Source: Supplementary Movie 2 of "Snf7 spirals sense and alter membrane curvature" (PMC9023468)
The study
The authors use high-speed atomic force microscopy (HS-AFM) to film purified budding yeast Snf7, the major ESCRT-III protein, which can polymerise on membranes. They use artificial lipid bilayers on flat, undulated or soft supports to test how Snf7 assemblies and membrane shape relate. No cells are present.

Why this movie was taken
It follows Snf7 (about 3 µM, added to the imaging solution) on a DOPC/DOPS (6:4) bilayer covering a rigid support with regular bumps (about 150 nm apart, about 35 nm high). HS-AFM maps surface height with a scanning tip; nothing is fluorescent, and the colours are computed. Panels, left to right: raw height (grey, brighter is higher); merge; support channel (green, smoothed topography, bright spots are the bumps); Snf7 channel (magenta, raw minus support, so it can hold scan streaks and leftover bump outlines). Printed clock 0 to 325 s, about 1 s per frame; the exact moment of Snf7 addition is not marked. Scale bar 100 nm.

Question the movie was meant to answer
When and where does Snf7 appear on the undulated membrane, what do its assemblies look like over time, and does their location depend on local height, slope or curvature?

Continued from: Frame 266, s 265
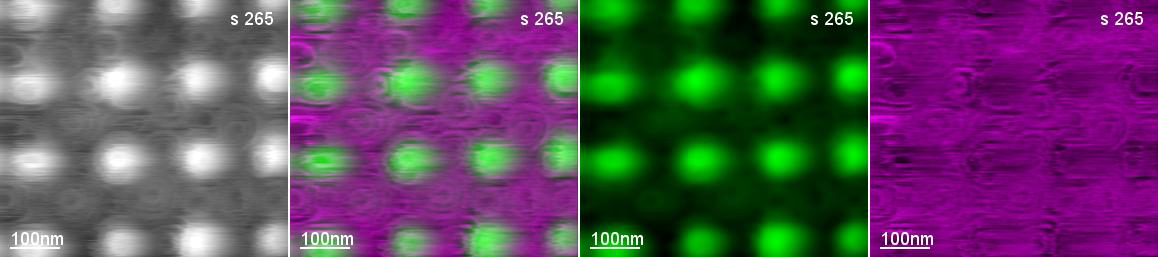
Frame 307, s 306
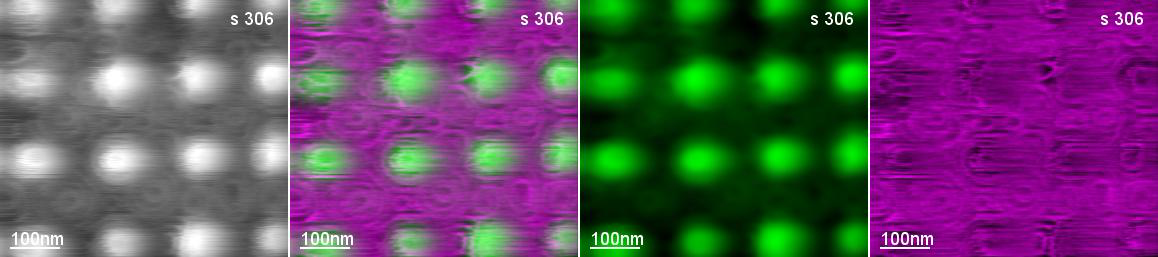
Snf7 shows its clearest remodelling of settled spirals, so the layer is crowded but not frozen. In the middle valley toward the right, the spiral keeps an outer turn about 80 nm across until roughly 296 s, blurs, and by 302 s is a smaller spiral centred some 20 nm away with that turn almost gone. At about 290 s the middle-valley spiral toward the left also shifts its core by roughly 15 nm. The lower-valley spiral at left stays within a few nanometres over the same scans, so stage drift does not explain this. Outer turns may have slipped free or been taken up by neighbours, letting the rest re-centre; the scanning tip may have helped, and nothing here reports the force.

Along the bumps, a raised arc skirts one in the third row through the whole interval, and a ring about 40 nm across remains at a second-row bump foot. Both fit Snf7 filaments held on or around the slopes. Beside another second-row bump, a pointed, raised junction is distinct by 292 s and at 306 s; filaments may meet or lift there, though poor tip tracking on the slope could do the same. The right-edge bump also carries rounded outlines, but its summit is not resolved.

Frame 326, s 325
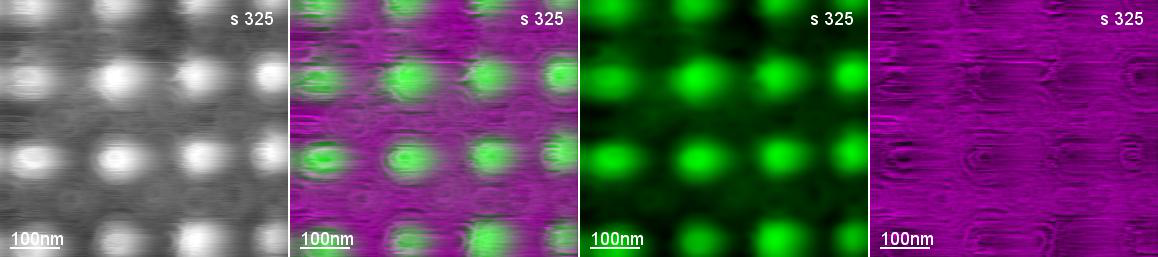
Snf7 ends the movie as a packed set of spirals that still adjusts locally. In the middle valley, the two spirals that had just shifted keep their new centres, the right-hand one smaller than before; the lower-valley spiral at left holds its centre and outer turn about 100 nm across. Fine detail blurs from about 320 s, but raw height at 325 s still shows rounded assemblies in the lower valley, so this is image clarity rather than disassembly.

At the second-row bump foot, the ring grows outward: a second outline about 65 nm across now surrounds the one near 40 nm, clearest at 306 to 319 s. A filament winding on an extra turn would do this, so Snf7 can probably still extend a spiral beside a bump where space remains. It blurs with its neighbours by 320 s, which does not show loss. The pointed junction nearby weakens. Arcs around the third-row and right-edge bumps persist, fitting filaments wrapped around the flanks, though their trailing sides are smeared.

Overall, Snf7 arrives as mobile filaments, crowds, then organises into spirals in pockets, beside bumps and around them. Exclusion from summits is not supported, and separate roles for height, slope and curvature remain unproven.

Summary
Snf7 is the filament-forming ESCRT-III subunit, and here it probably binds DOPS and polymerises without its usual activators. Until about 45 s the bumpy membrane carries no recognisable assembly. Strands 150 to 300 nm long then appear (47 to 54 s) and change path within a second, as loosely held filaments would if they slide or are pushed by the tip.

From 58 to about 80 s mobile texture spreads through most valleys and onto flanks. The first nested ring appears at about 98 to 109 s, and by 116 to 130 s several valleys hold spirals with a central ring of about 30 nm. By 183 to 224 s up to three turns can be counted, out to about 100 nm and 16 to 18 nm apart. Filaments also loop over a saddle from about 150 s and skirt bumps.

Most lower-valley spirals then hold, but others remodel: one slides about 20 nm (242 to 252 s), one loses its outer turn and re-centres (296 to 302 s), and a ring at a bump foot forms (241 to 251 s) and gains a second turn (306 to 319 s). Crowding and DOPS contacts probably restrain them without freezing them, with no Vps4 or ATP to drive turnover.

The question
Partly. The movie shows when Snf7 becomes visible (about 45 to 58 s), its change from mobile filaments to the first spirals (98 to 130 s), and their later remodelling (236 to 319 s). Large, round spirals are clearest in the pockets between four bumps. Smaller rings and arcs also lie at bump feet, over a saddle and around flanks; the best of these are absent before Snf7, so they are not contour remnants.

No geometry is therefore shown to be avoided. The bare summits at 131, 132 and 141 s are a subtraction mismatch. Summits are poorly resolved here, but companion recordings of the same kind of support show spirals on them. Height, slope and curvature vary together on each bump, so this movie cannot separate them.

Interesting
First, Snf7 seems to arrive as mobile filaments before spirals settle (47 to 109 s). Spirals might form by capture and curling of preformed filaments, not only by growth in place. Confidence is moderate, since the tip may move filaments. Varying tip force and comparing monomeric with pre-polymerised Snf7 would test this.

Second, pocket spirals stop near 80 to 100 nm across (183 to 296 s), whereas a companion movie on a flat rigid support shows one widening from about 120 to 200 nm in six minutes. Slopes or neighbours could set the size here. Confidence is moderate for the limit and low for the cause, because conditions may differ. Changing bump spacing and Snf7 concentration would separate the two.

Third, settled spirals still slip, lose turns or gain them beside bumps (236 to 319 s), while lower-valley ones stay. Uneven slopes may strain filaments enough to re-centre them. Confidence is high that they moved, low for the cause. Less frequent scanning, and matched flat and patterned areas, would test tip effects against geometry.

